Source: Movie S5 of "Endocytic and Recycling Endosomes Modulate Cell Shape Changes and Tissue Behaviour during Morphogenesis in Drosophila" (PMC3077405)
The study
Dorsal closure is the late embryonic stage at which a gap in the dorsal epidermis, filled by a second epithelium called the amnioserosa, is normally closed. The authors express dominant negative (DN) Rab5, meant to block endocytosis, or Rab11, meant to block recycling, in one or both tissues of living embryos, and film cell shapes and tissue movement.

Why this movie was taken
It is the case with Rab5 DN in the epidermis, driven in segmental stripes by enGAL4 (the driver is leaky in some amnioserosa cells). The frames carry no label of which cells express it. All cells carry ubi-DE-CadherinGFP (shown in white), which marks apical cell outlines at the adherens junctions. Single greyscale panel; the embryo is imaged from its dorsal side from stage 13. By the methods, about 50 confocal sections 1 µm apart were taken every 2 min at 24°C; how they were projected is not stated. The last frame is labelled 230 min; the first has no printed time. Scale bar 50 µm.

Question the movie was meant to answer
How do the epidermis and amnioserosa behave over time when Rab5 DN is expressed in epidermal stripes, compared with wild type?

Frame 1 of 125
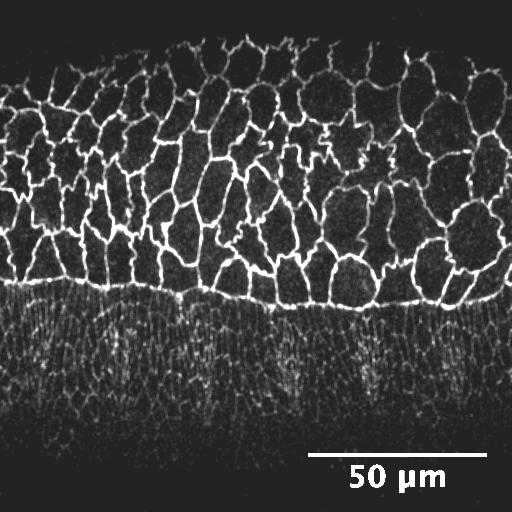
Dorsal closure brings two epithelia together: the epidermis, made of small, tightly packed cells, advances over the gap filled by the amnioserosa, a sheet of large, flat cells. In wild type, amnioserosa cells pulse and shrink their apices, an actomyosin cable tensions the epidermal margin, and the flanks finally zip together. Both tissues must remodel their cadherin junctions as they change shape, partly by endocytosis, which Rab5 DN should block. Expressing it in epidermal stripes asks whether closure tolerates that block in one tissue, and whether the neighbouring tissue responds.

Closure is still early: the amnioserosa is broadly exposed, many of its cells 10–15 µm across, and only one epidermal flank is in view. The two tissues meet along a bright, nearly smooth line of cadherin, suggesting a margin under tension, although myosin is not labelled. Epidermal cells beside it are already narrow and elongated toward the dorsal midline. Deeper in the flank, speckled cadherin brightens in patches about 23 µm apart, probably once per segment. A wild-type embryo in this study shows similar, less regular patches at the same spacing early on, so they mark the segmental pattern but do not identify Rab5 DN cells. Amnioserosa cells are mixed: some rounded and smooth, others with crumpled junctions, implying more junction length than their apices need. Such slack also occurs in wild-type early amnioserosa, so one frame cannot tie it to leaky Rab5 DN.

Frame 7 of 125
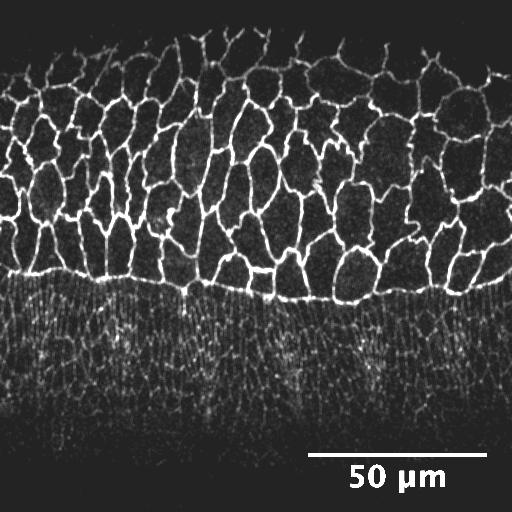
The amnioserosa cells are pulsing, so the mixture of smooth and crumpled outlines seen earlier largely reflects cells caught in different phases. Over 12 minutes, a small star-shaped cell in the central amnioserosa roughly doubles its apical area, reaching nearly 290 µm², one of the largest in its neighbourhood. Just below it, toward the epidermis, a narrow cell widens, narrows and widens again. Its rounded neighbour also fluctuates, but moves oppositely in only some steps, so each cell probably answers to several neighbours rather than to one shared junction. In wild type, such cycles come from transient apical actomyosin contractions; probably the same happens here, though sampling every 2 minutes is too coarse to time them. Because junctions crumple and straighten reversibly, slack alone is poor evidence of leaky Rab5 DN.

Closure itself has barely progressed: the epidermal margin shifts dorsally by only 2–3 µm, and the amnioserosa shifts with it by at least as much, so embryo movement probably accounts for most of this. The margin stays continuous and the speckled epidermal patches hold their spacing, fitting a segmental pattern.

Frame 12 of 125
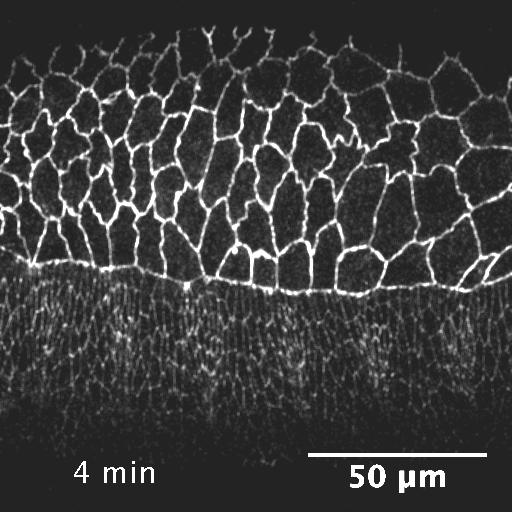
The amnioserosa is still pulsing vigorously, and one cell now goes through a full cycle. The star-shaped central cell that had opened wide crumples to a narrow shape within a single 2-minute step, reopens for several frames, then folds back into a small star. As it shrinks the second time, the cells bordering it toward the epidermis swell and their wrinkled junctions straighten. This is what mechanical coupling through shared cadherin junctions predicts: a contracting apex, probably driven by medial actomyosin, stretches its neighbours. The small wedge cell at the epidermal margin stays compact throughout, so activity differs between cells.

Little of this becomes net tissue shrinkage yet. The margin moves dorsally by another 2–3 µm, which embryo drift could partly explain, and stays continuous. The speckled epidermal patches persist without visible breaks between cells, so if they mark Rab5 DN, adhesion is holding there so far. The printed clock starts within this interval, perhaps marking the authors' chosen stage for comparing embryos.

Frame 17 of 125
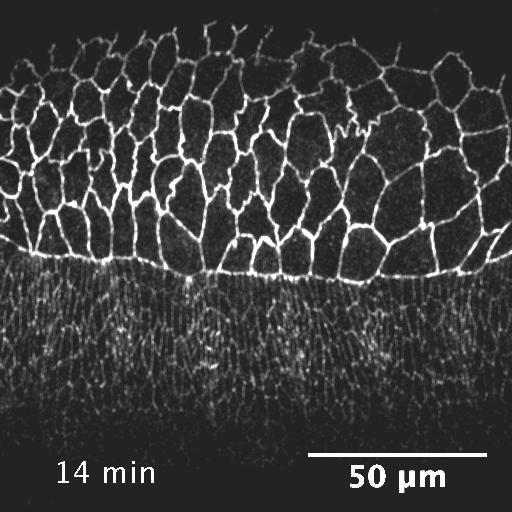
The amnioserosa pulse is now fast enough to sit near the limit of the sampling. The central star-shaped cell is contracted at 4, 8 and 12 min (about 155–190 µm²) but broad at 6, 10 and 14 min (about 270 µm²). This fits a period of about 4 minutes, within the 1.5–6 min reported for wild type (PMC4656187), though 2-minute sampling could hide faster cycles. Marginal amnioserosa cells pulse too: one beside the rounded cell crumples at 10 min and has reopened by 12, so contact with the epidermis does not hold it rigid.

Meanwhile the epidermal margin moves dorsally by 2–5 µm, but dorsal amnioserosa cells move about 2.5–3 µm the same way. The tissue between them narrows by 1 µm at most, and the summed apical area of the cells in view is unchanged. The pulses therefore exchange area without yet producing clear net contraction, and much of the margin's movement could be drift or rolling of the embryo.

The speckled epidermal patches remain continuous with their neighbours and travel with the moving flank.

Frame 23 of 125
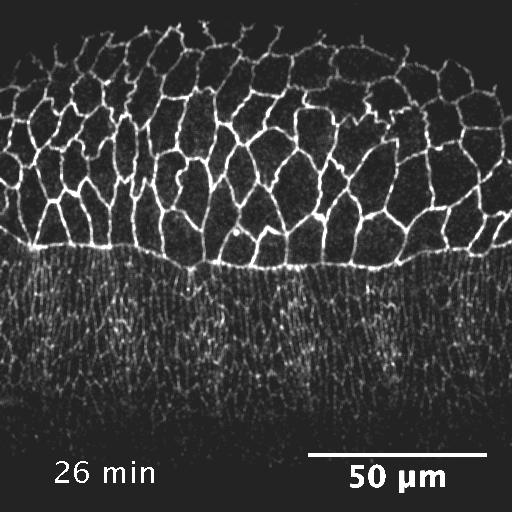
The epidermis keeps advancing and the amnioserosa only now begins to narrow, unevenly. Most of the margin moves dorsally by 2–4 µm in 12 minutes, and one stretch toward one end by about 6 µm. Nearby dorsal amnioserosa cells move the same way by only 1–3 µm, so drift or rolling explains part of the movement, but the cells in view also lose about 3% of their summed apical area. Narrowing is clearest at the leading stretch. The margin now bows between lagging points, one a small notch, which do not match the speckled patches one for one; local differences in amnioserosa pull are one possible cause.

Pulsing continues. Two central neighbours trade area: one is large and the other narrow at 18 min, they become more equal, and by 26 min the second is a small wedge beside its swollen partner. This swing takes about 8 minutes, so the earlier 4-minute period is not general. The marginal wedge cell, previously compact, also widens. One cluster of dorsal junctions stays zigzagged throughout, suggesting excess length that lasts at least these 12 minutes; leaky Rab5 DN is possible but unproven.

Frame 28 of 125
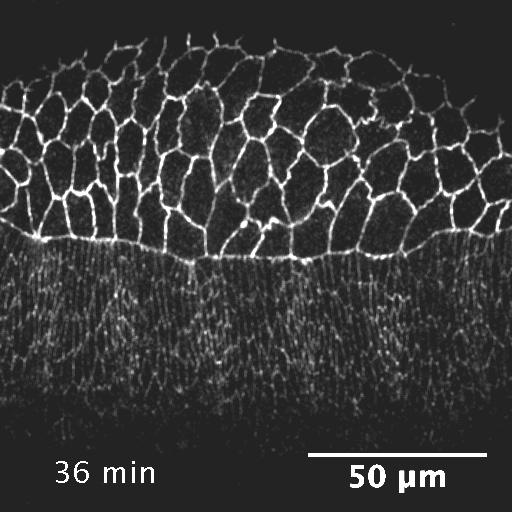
The amnioserosa is now narrowing clearly, because its dorsal part no longer moves with the flank. The epidermal margin advances about 2–3 µm along most of its length and nearly 5 µm toward the end that was already leading, while dorsal amnioserosa cells hold still or shift by about 1 µm in either direction. The tracked cells lose about 8% of their summed area. This convergence cannot be simple drift, although rolling of the curved embryo could add to it. The small notch persists but advances too.

Pulses still exchange area between cells. One amnioserosa cell dorsal of centre contracts until about 28 min, then swells into a large, smooth disc by 36 min. Closer to the epidermis, a spindle-shaped cell broadens by 28 min, narrows by 34 and is broad again at 36. The swelling disc stretches part of the zigzag cluster smooth, so some of that slack is reversible. The remaining folds do not identify leaky Rab5 DN.

The speckled epidermal patches travel with the flank without visible gaps.

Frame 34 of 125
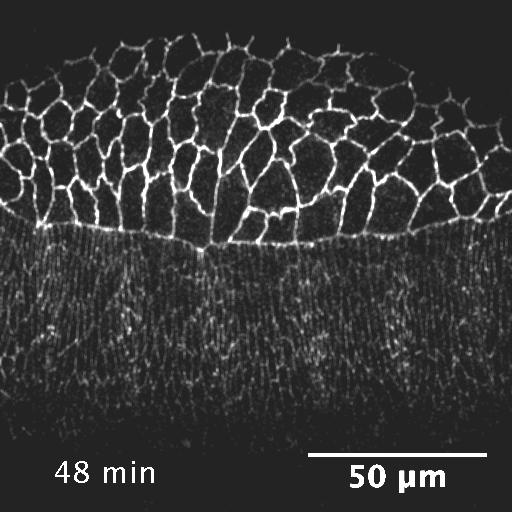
The amnioserosa keeps giving ground, and the epidermis catches up where it had lagged. Most of the margin advances 2–4 µm, but a stretch toward the leading end moves about 5–6 µm, while many of the most dorsal amnioserosa junctions barely move. The tissue between has therefore narrowed. One shallow notch flattens although the speckled patch beneath it persists, whereas the sharper notch survives; this weakens any simple link between lag and putative Rab5 DN stripes.

The disc-shaped cell that had swollen now shrinks over about 10 minutes into a flattened, angular cell, as its neighbour toward the epidermis enlarges and rounds up. Nearer the margin, a triangular cell is small at 36 and 44 min but broad at 38, 42 and 48, largely opposite to the cell dorsal to it. Fast and slow contractions, probably actomyosin-driven, thus coexist. Between this triangular cell and two small marginal cells, a thick, kinked cadherin junction persists, perhaps excess membrane or cadherin; leaky Rab5 DN remains unproven.

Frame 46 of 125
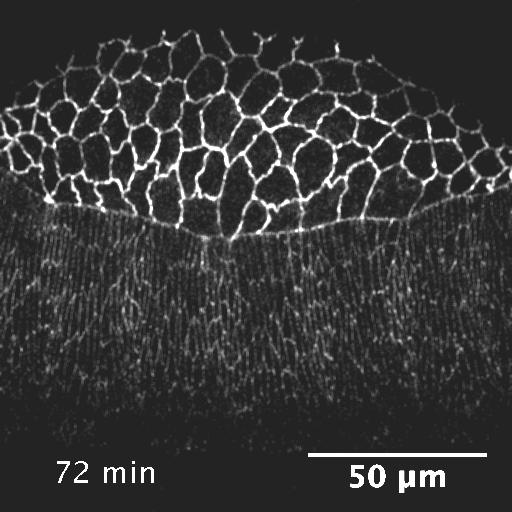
The amnioserosa is now narrowing fastest toward its two ends, so the epidermal margin is becoming the curved edge of an eye-shaped opening. In 24 minutes the flank advances about 2–5 µm near the middle but 8–10 µm toward the ends, while the most dorsal amnioserosa cells shift about 1 µm toward it. Tracked amnioserosa cells lose nearly a fifth of their summed area. This resembles wild-type geometry, although the opposite flank and any zippering are out of view.

The row of amnioserosa cells against the margin, toward one end, shortens from about 12 to 7 µm and becomes crumpled. That loss matches most of the local advance. In wild type, peripheral cells tend to contract down first; the same is probably happening here. Central cells still pulse: one shrinks, is broad and round at 64 min, and is narrower by 68.

The sharp notch blunts into a wider angle, so it was not a fixed defect. A few epidermal cells at the margin, above one speckled patch, now look unusually broad; Rab5 DN could have impaired their elongation, but expression is unmarked. The flank stays continuous, and the thick, kinked amnioserosa junction persists.

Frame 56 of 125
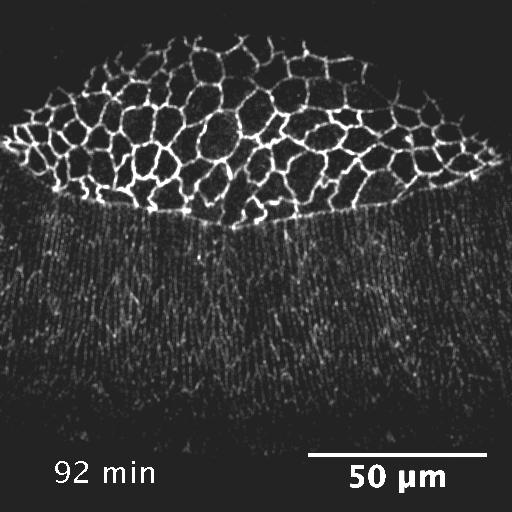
The amnioserosa is now being closed in from its ends as well as its visible flank. Both ends taper into corners inside the field, with amnioserosa cells there crowded and reduced to about 5 µm across. These are probably the canthi, where zippering occurs in wild type, but the opposite epidermis is out of view, so zippering itself is not shown. The flank advances 2–4 µm near the middle and 5–7 µm toward one end. The central and dorsal amnioserosa moves the opposite way, by about 3 µm near the centre and 4–6 µm dorsally. That is too much for a still background: contraction draws the tissue together, and the embryo is probably also rolling toward this flank. Tracked cells lose nearly 30% of their summed area.

Contraction of marginal amnioserosa cells has spread toward the middle. Two cells near the deepest point of the margin shorten, one from about 10 to 5 µm, and junction ends bunch into bright folds, probably because apices shrink faster than cadherin-bearing membrane is removed. A central cell behaves differently: it swells, narrows briefly at 78 min, recovers at 80, then declines only slowly and is still among the largest, while its small neighbour crumples.

The old notch is now only a slight bend. The epidermis stays continuous, so any Rab5 DN there is still not visibly stopping closure.

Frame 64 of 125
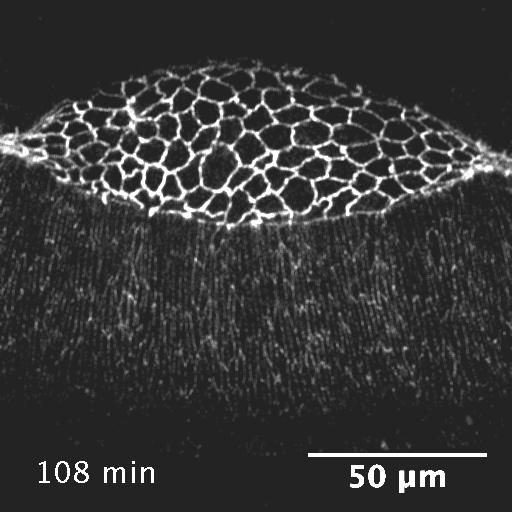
The two epidermal flanks are now meeting at the ends of the opening, so closure has probably entered its zippering phase. Dense cadherin bands extend outward from both corners, thin lines probably marking the opposite epidermal edge converge on them, and the opening loses about 10 µm of length. The cadherin signal cannot show whether these edges have fused.

Across the middle, the visible margin barely moves, while central amnioserosa cells shift about 8 µm toward it, and some dorsal ones up to 12 µm. Amnioserosa contraction contributes, since tracked cells lose about 40% of their apparent area, but the opposite side coming into view suggests that the embryo is also rolling, which could hide epidermal advance and foreshorten the cells. I would not read this as a Rab5 DN stall.

Marginal amnioserosa cells flatten into slivers with thick junctions crowded against the margin. Toward one end, junctions gather from about 98 min into a bright knot, probably strongly constricted apices; delamination is possible but unproven. The large central cell shrinks only modestly. The epidermal margin remains continuous and smoother than before.

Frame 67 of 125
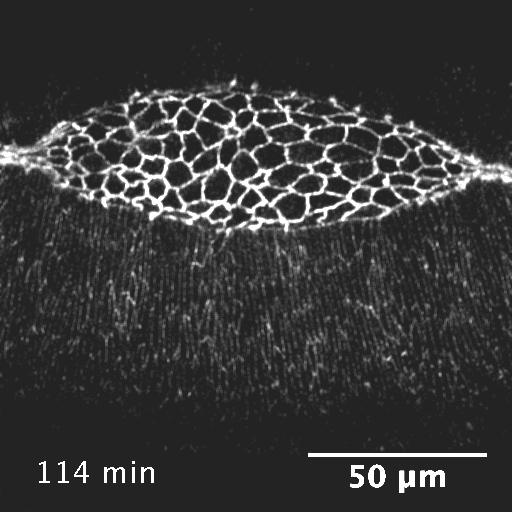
The opening is shortening quickly from both ends, consistent with zippering. In 6 minutes the corners draw inward by about 8–10 µm in total, and the dense cadherin bands where the flanks meet lengthen. The opposite margin now shows as a thin line studded with bright junction points. It moves about 6 µm toward the near margin, which itself shifts 1–2 µm ventrally, so embryo rolling continues and the narrowing cannot be read as pure closure.

Central amnioserosa cells are now contracting strongly too. The large round cell loses close to half its apparent area, shrinking in length and width, while its dorsal neighbour rounds up rather than flattening; rolling alone would not do this.

The bright knot toward one end fades into faint, radiating junctions. Constricted apices may have relaxed or sunk; delamination remains unproven.

Near the deepest point of the margin, a few epidermal cells look broad or hooked among slender neighbours, possibly Rab5 DN cells with disturbed shape, but the flank stays continuous.

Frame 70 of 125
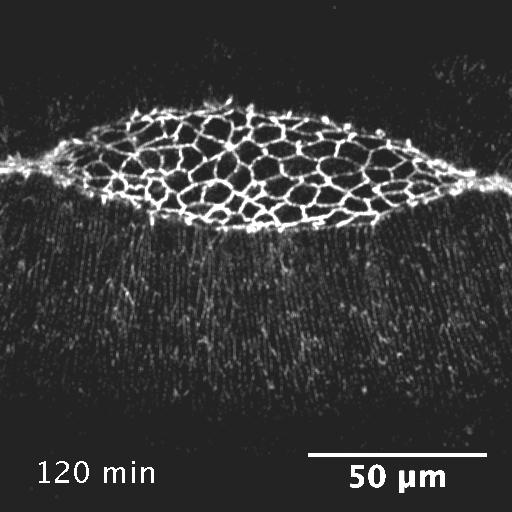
Closure is now narrowing the opening from both sides, with corrections for rolling still needed. In 6 minutes its greatest apparent width falls from about 40 to 34 µm: the opposite margin comes about 5 µm closer while the near margin stays almost still. The corners shift 3–4 µm toward the near flank, so rolling continues. Relative to them, both margins approach the midline. The opposite half narrows although rolling should bring more of it into view, so some of this is real closure. The near half may also be foreshortened. The corners still close inward, with end amnioserosa cells crowding into them.

In the central amnioserosa, a tiny apex about 3 µm across collapses to a bright point within about 4 minutes, and its neighbours now meet there as a rosette. Extreme constriction or early delamination could produce this, but cadherin shows only the apex.

One hooked epidermal outline is no longer distinct, so it is weak evidence for a lasting Rab5 DN defect. The flank remains continuous.

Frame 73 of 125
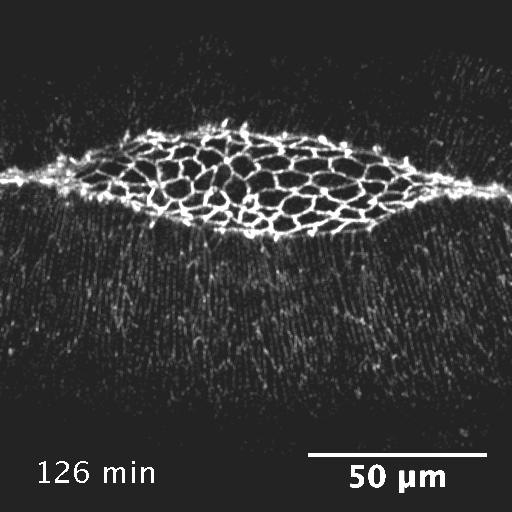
Closure is now shortening the opening unequally: one end zips quickly while the other lags. In 6 minutes the faster corner moves inward by roughly 8 µm, leaving a longer seam of dense cadherin, while the other gains only about 1 µm. The greatest apparent width falls from about 34 to 29 µm. The embryo keeps rolling, bringing the opposite epidermis further into view, but both margins still approach the line joining the corners. The opposite side narrows despite turning toward the viewer, so part of this is real closure.

In the amnioserosa, the collapsed apex has not reopened, and its neighbours still meet at a bright cadherin point. Such persistence makes an ordinary pulse less likely and favours apex loss or early delamination, though its cell body is unseen. Closer to the near margin, two rounded cells shrink and a small apex tightens into a thick ring, so strong constriction is spreading.

The flank stays continuous, so any Rab5 DN there is still not visibly preventing zippering.

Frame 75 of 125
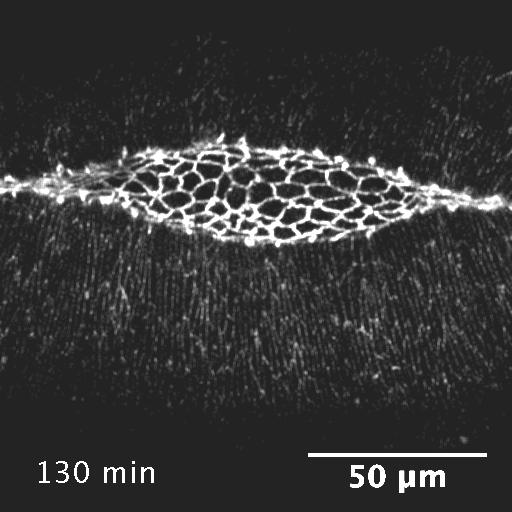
Closure continues, with the amnioserosa now flattening hardest along the newly visible opposite flank. In 4 minutes the greatest apparent width falls from about 29 to 26 µm. The near margin and both corners shift together by about 2–3 µm, as rolling predicts, while the opposite margin moves about 5 µm. Amnioserosa cells beside that margin flatten into slivers although rolling should turn them more face-on, so their shrinkage is probably real. At the end that had been lagging, small open apices also thin into slivers over roughly 6 µm of the opening's length, so that end is catching up.

The collapsed apex still has not reopened. Its bright cadherin point fades slightly, and an oval cell touching it narrows to about half its width, perhaps contracting or being squeezed by its neighbours. Near the close flank, the thick ring tightens further and a neighbouring small apex closes down, without visible rebound so far. In wild type, late pulses ratchet similarly; cadherin outlines alone cannot show whether cells leave the sheet.

The epidermis still shows no visible gap.

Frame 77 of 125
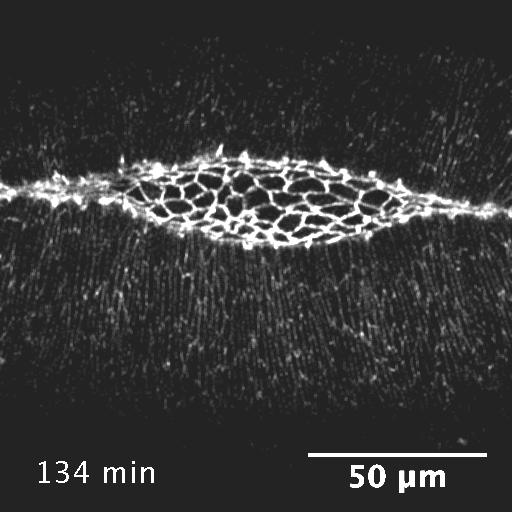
Closure advances on all sides. In 4 minutes the greatest apparent width falls from about 26 to 24 µm, and open apices retreat by a few micrometres at each corner, so neither end clearly lags over this short interval. The corners and opposite margin shift about 2–3 µm toward the near flank, while the near margin moves less than 1 µm. Rolling therefore continues, and much of the near-half narrowing could be foreshortening. The shortening along the opening is harder to explain that way, and supports continued zippering.

The amnioserosa contracts cell by cell. Beside the deepest point of the near margin, one apex shrinks from about 6 to 4 µm across while its dorsal neighbour broadens, so cells probably still exchange area despite late-stage crowding. The thick-walled small apices next to them stay constricted, and the collapsed apex has not reopened. Cells along the opposite margin remain slivers stacked parallel to it, and open apices at both ends keep thinning into the seam.

The epidermis still lies in continuous, aligned rows, without a visible gap.

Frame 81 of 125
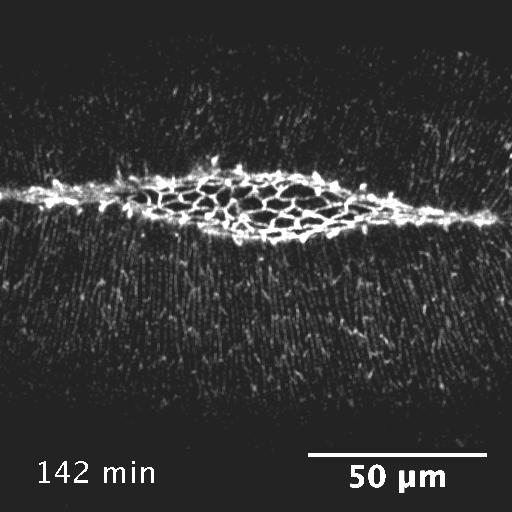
Closure is now drawing in from both margins and both ends, and less of it can be blamed on rolling. In 8 minutes the greatest apparent width falls from about 24 to 19 µm. The opposite margin moves about 3–4 µm, and the near margin advances dorsally by roughly 1 µm although the faster-shifting corner moves the other way. That opposed movement points to real narrowing.

The amnioserosa collapses hardest near one corner. A rounded apex about 8 µm wide flattens by 136 min while its neighbour toward the near flank swells, partly recovers at 138, and then both thin to slivers by 142. They still pull against each other, but the pair now loses area overall, probably through ratcheted contraction, with squeezing as the flanks meet contributing. A more central cell stays broad and dome-shaped, so contraction remains uneven.

Near-flank epidermal cells stay narrow and aligned except for one persistent kinked cadherin line; Rab5 DN could cause it, but expression is unmarked.

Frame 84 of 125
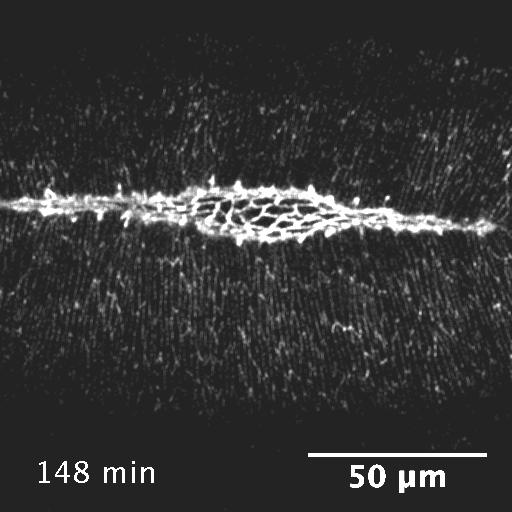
The amnioserosa now collapses fastest at its ends, so closure looks like rapid loss of the last open apices ahead of the meeting flanks. In 6 minutes the region of open apices shortens from roughly 68 to 42 µm. Much of this happens in the last 2 minutes at one end, where a file of small cells flattens into slits within the cadherin seam. Slits remain visible there, so apical collapse is running ahead of any completed epidermal fusion.

The greatest apparent width falls from about 19 to 15 µm. The opposite margin moves about 5 µm and the corners 2–3 µm toward the near flank, while the near margin holds; rolling therefore explains only part of it. The dome-shaped cell, previously an exception, flattens to a slit, whereas one apex nearby stays tall across the midline, so foreshortening alone is not the cause.

The kinked epidermal cadherin line curls further, as excess junction might, but the flank remains continuous. Putative Rab5 DN is still not visibly blocking closure.

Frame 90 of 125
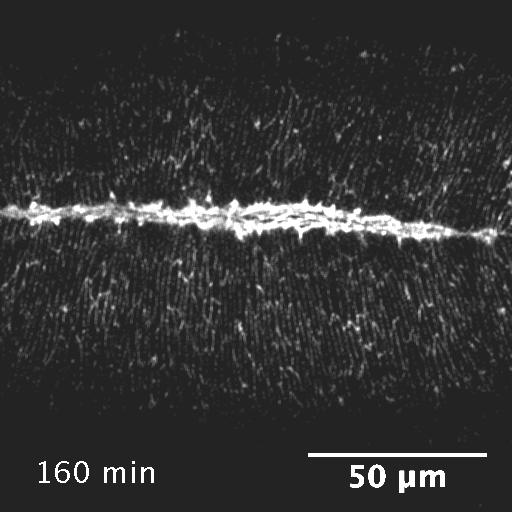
The amnioserosa loses nearly all its open apical surface as the two epidermal flanks come almost into contact. The greatest apparent width falls from about 15 to 9 µm, most of it between about 150 and 156 min, then changes little. The near margin advances dorsally by 1–2 µm while both ends of the seam shift the other way, so rolling cannot explain the closure. Even the apex that stayed tall across the midline collapses, leaving stacked slits. At one end of this pocket, cell outlines blur, then a narrow waist forms where the flanks pinch together, as zippering predicts; sinking of amnioserosa cells is possible but unseen.

Near the end of the faster-tapering side, the thick cadherin band thins to a fine line, probably as amnioserosa junctions leave the surface and a single seam remains.

Both flanks stay continuous, with aligned narrow cells. The kinked epidermal line breaks into speckles, so it was not a stable defect. Putative Rab5 DN has not prevented near-closure.

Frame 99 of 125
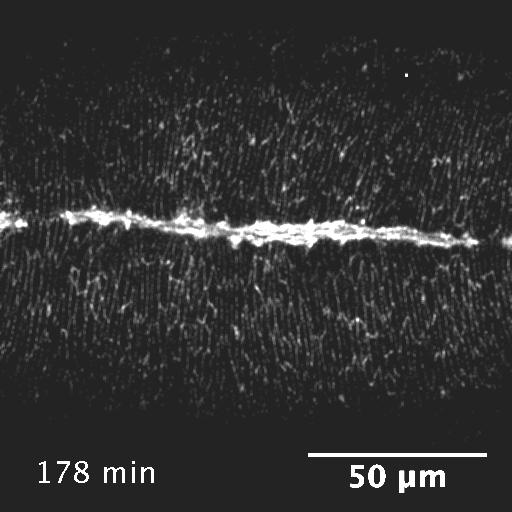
Zippering is completing piecewise, and the amnioserosa now survives as separate remnants in the seam rather than one strip. The fine cadherin line near one end fades further. Near the other end, the band clears at about 166 to 170 min, leaving a stretch of roughly 10 µm with only faint cadherin. The flanks stay closely apposed there, so these dim stretches are probably joined epidermis with ordinary junction levels. That supports the earlier idea that amnioserosa junctions leave the surface, although cadherin cannot show where the cells go. The bright remnants beyond these stretches also move outward, so lengthwise tissue stretching may help separate them.

The central pocket narrows from about 9 to 7 µm, much of it after 174 min, and its slits become harder to distinguish. The seam shifts toward the near flank then, so residual rolling could contribute. Most epidermal cells remain narrow and aligned, but clusters of kinked, wider outlines now interrupt the near flank in several places. Rab5 DN could cause them, though expression is unmarked. The cells there stay attached, so putative Rab5 DN is not visibly preventing seam formation.

